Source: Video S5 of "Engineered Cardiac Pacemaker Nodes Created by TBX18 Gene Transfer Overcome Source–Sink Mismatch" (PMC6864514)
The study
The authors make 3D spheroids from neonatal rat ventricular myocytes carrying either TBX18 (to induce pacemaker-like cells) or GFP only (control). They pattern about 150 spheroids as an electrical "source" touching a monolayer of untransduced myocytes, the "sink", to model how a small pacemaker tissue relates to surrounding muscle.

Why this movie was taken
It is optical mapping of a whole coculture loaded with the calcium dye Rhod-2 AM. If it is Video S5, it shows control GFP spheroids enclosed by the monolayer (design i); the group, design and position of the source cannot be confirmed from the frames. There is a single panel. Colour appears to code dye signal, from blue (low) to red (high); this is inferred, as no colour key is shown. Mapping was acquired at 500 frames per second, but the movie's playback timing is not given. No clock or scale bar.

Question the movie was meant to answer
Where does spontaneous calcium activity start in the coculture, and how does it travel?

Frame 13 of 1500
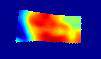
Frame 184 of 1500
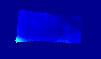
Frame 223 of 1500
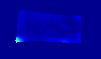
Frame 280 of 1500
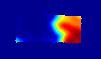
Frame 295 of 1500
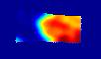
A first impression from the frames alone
The final front reshapes from beat to beat, as the lagging long edge catches up and then leads the middle. Seen: with the front near the far end, it is clearly slanted in beats one to three (frames 13, 310, 607), with the long edge opposite the starting corner last. It is much straighter in beat four (frame 899) and concave in beat five (frame 1213), when both edges lead a central pocket. Frames 13 and 899 have mid-sheet fronts at similar positions, so the difference is not only sampling time. The notes treat the conduction pattern as stable and do not describe this trend. Inference: conduction along that edge improves as pauses lengthen, or the route of activation shifts. The move of the earliest point away from the corner cannot explain it alone, because beat three started at the new point and still arrived slanted. The raised far corner could make its edge look early, but its resting signal falls over these beats.

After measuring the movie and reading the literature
One edge of a heart-cell sheet speeds up
In one beating sheet of rat heart cells, the wave along one long edge arrives earlier relative to the middle over two successive beat-to-beat steps, so that at the far end this edge changes from last to level with, or slightly ahead of, the middle.

The evidence is one edge of one sheet, two beat-to-beat steps out of four, with no repeat in three other mapping movies. The tests that would settle cause (fixed-rate pacing, a motion blocker, raw images) cannot be run from this file.

The sheet is a rectangle driven from one short end, probably the GFP-control embedded design (inferred). The first reader saw the front near the far end change from slanted to straight to concave. That is real. The lower long edge trails mid-sheet at the far end by 3.6, 3.5 and 3.7 frames in beats 1 to 3, then by 2.2, then is level or slightly ahead (-0.2). Thresholds from 25 to 75 percent and three subsamplings agree; pixel scatter is about 0.5 frame. The opposite edge already led slightly and shows no such gain.

The timing-difference map adds that the change is not a general reshaping: it is a strip along the lower border that gains time as the wave travels. Mid-sheet transit stays near 57.5 frames. Upstrokes in the strip slide earlier with similar shape.

Some measurements temper this. Edge transit in beat 4 (53.6 frames) equals beat 2 (53.5), which started elsewhere; only beat 5 (51.4) beats every earlier one. Rows just above the strip slowed upstream while speeding up downstream, and the upper rows slowed by about 0.8 frame. Beat 6 is cut off before the far end, and its edge lag near the entry is not smaller.

Why? The earliest point is the same in beats 3 to 5, so the wave is not launched from a new place. Lengthening pauses do not explain beat 4: its interval was shorter (292 against 298 frames) and the edge's rest shorter at all three sites measured. They may contribute to beat 5, which followed 313 frames and longer rest at two of three edge sites. I favour a local gain in border conduction; its cause is untested. Contraction is the main unresolved artefact.

s006 and s008 show no long-edge strip; s007's origin jumps. The paper does not report the change and averaged successive transients in its maps; Figures 3, 5 and 6 do not show it. The nearest paper opened, PMC9541716, reports beat-to-beat pattern changes read as origin switching. What remains new is a single case with a fixed origin, confined to a border.

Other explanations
1. Rate or pause dependence (conduction restitution), perhaps local to the strip: 18%. For: the larger step (4 to 5) follows the longest interval, and the edge at cols 45 and 60 had longer rest then; beat 4 is no faster along the edge than beat 2. In s006 transit shortens from 42.4 to 37.5 frames as the cycle lengthens from about 117 to 127 (r = -0.74), though its origin also drifts, so that is not a clean control. Against: the edge gained 1.5 frames of lag in beat 4 after a shorter interval, and mid-sheet transit did not shorten in beat 5.

2. Contraction or motion artefact: 14%. No motion blocker is named in the passages read. Against: one edge only, and upstroke shape is largely kept; a 4-frame gain would need roughly 2 px of apparent shift (inference). Raw texture is lost, so this is untested.

3. Mask, compression, display scaling or raised-corner artefact: 4%. Several thresholds agree and the strip extends far beyond the corner.

4. Shift of the earliest site: 3%. It moved between beats 2 and 3, changing timing mainly near the starting end; beats 3-5 share one origin.

5. Second focus or entry on the lower edge: 1%. Edge times look smooth, by eye on the plotted profile, with no local early site.

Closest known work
NEAREST: PMC9541716 (opened, passages). Murine ventricular cultures on stretchable electrodes. Same: spontaneous beats start at the edge and activation patterns vary from beat to beat, with larger changes linked to larger intervals. Differs: the changes are read as jumps of the origin, and each beat is summarised by one slowness vector from 12 electrodes, so a border strip changing with a fixed origin would not be resolved. Blebbistatin reduced pattern complexity, so contraction may matter here. What is left as new: one instance of pattern change with a fixed origin, localised to a border strip.

PMC4452796 (opened, passages): neonatal rat monolayers; instability of spontaneous activity and activation sites by substrate. No local border change in the passages read.

PMC1236963 (opened, passages): simulation in which edges slow transverse propagation; static, not beat-to-beat.

PMC6215968 (abstract opening only): lists factors affecting velocity, including rate, curvature, bath loading and thickness.

PMC10240081 and PMC5644204 (abstract openings only): monolayer mapping or conduction; no such observation in what was shown.

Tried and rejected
Raised-corner artefact: unlikely, since the trend extends to col 60 and holds at several thresholds. Sampling time: rejected by interpolated maps and by 9-frame resampling. Origin shift: rejected for beats 3-5. Rest interval: does not explain beat 4, may contribute to beat 5. A steady gain over all beats: rejected, since beats 1-3 are flat and edge transit in beat 4 equals beat 2. In s006 the largest residual change (beats 0-7) is near one upper-left corner, about +/-2-4 frames at 9-frame sampling, not a long-edge strip; not counted as a repeat. s008 residuals are at most 2.3 frames at 8-frame sampling, mostly in the narrow arm. s007 residuals reach 9 frames but its origin jumps.

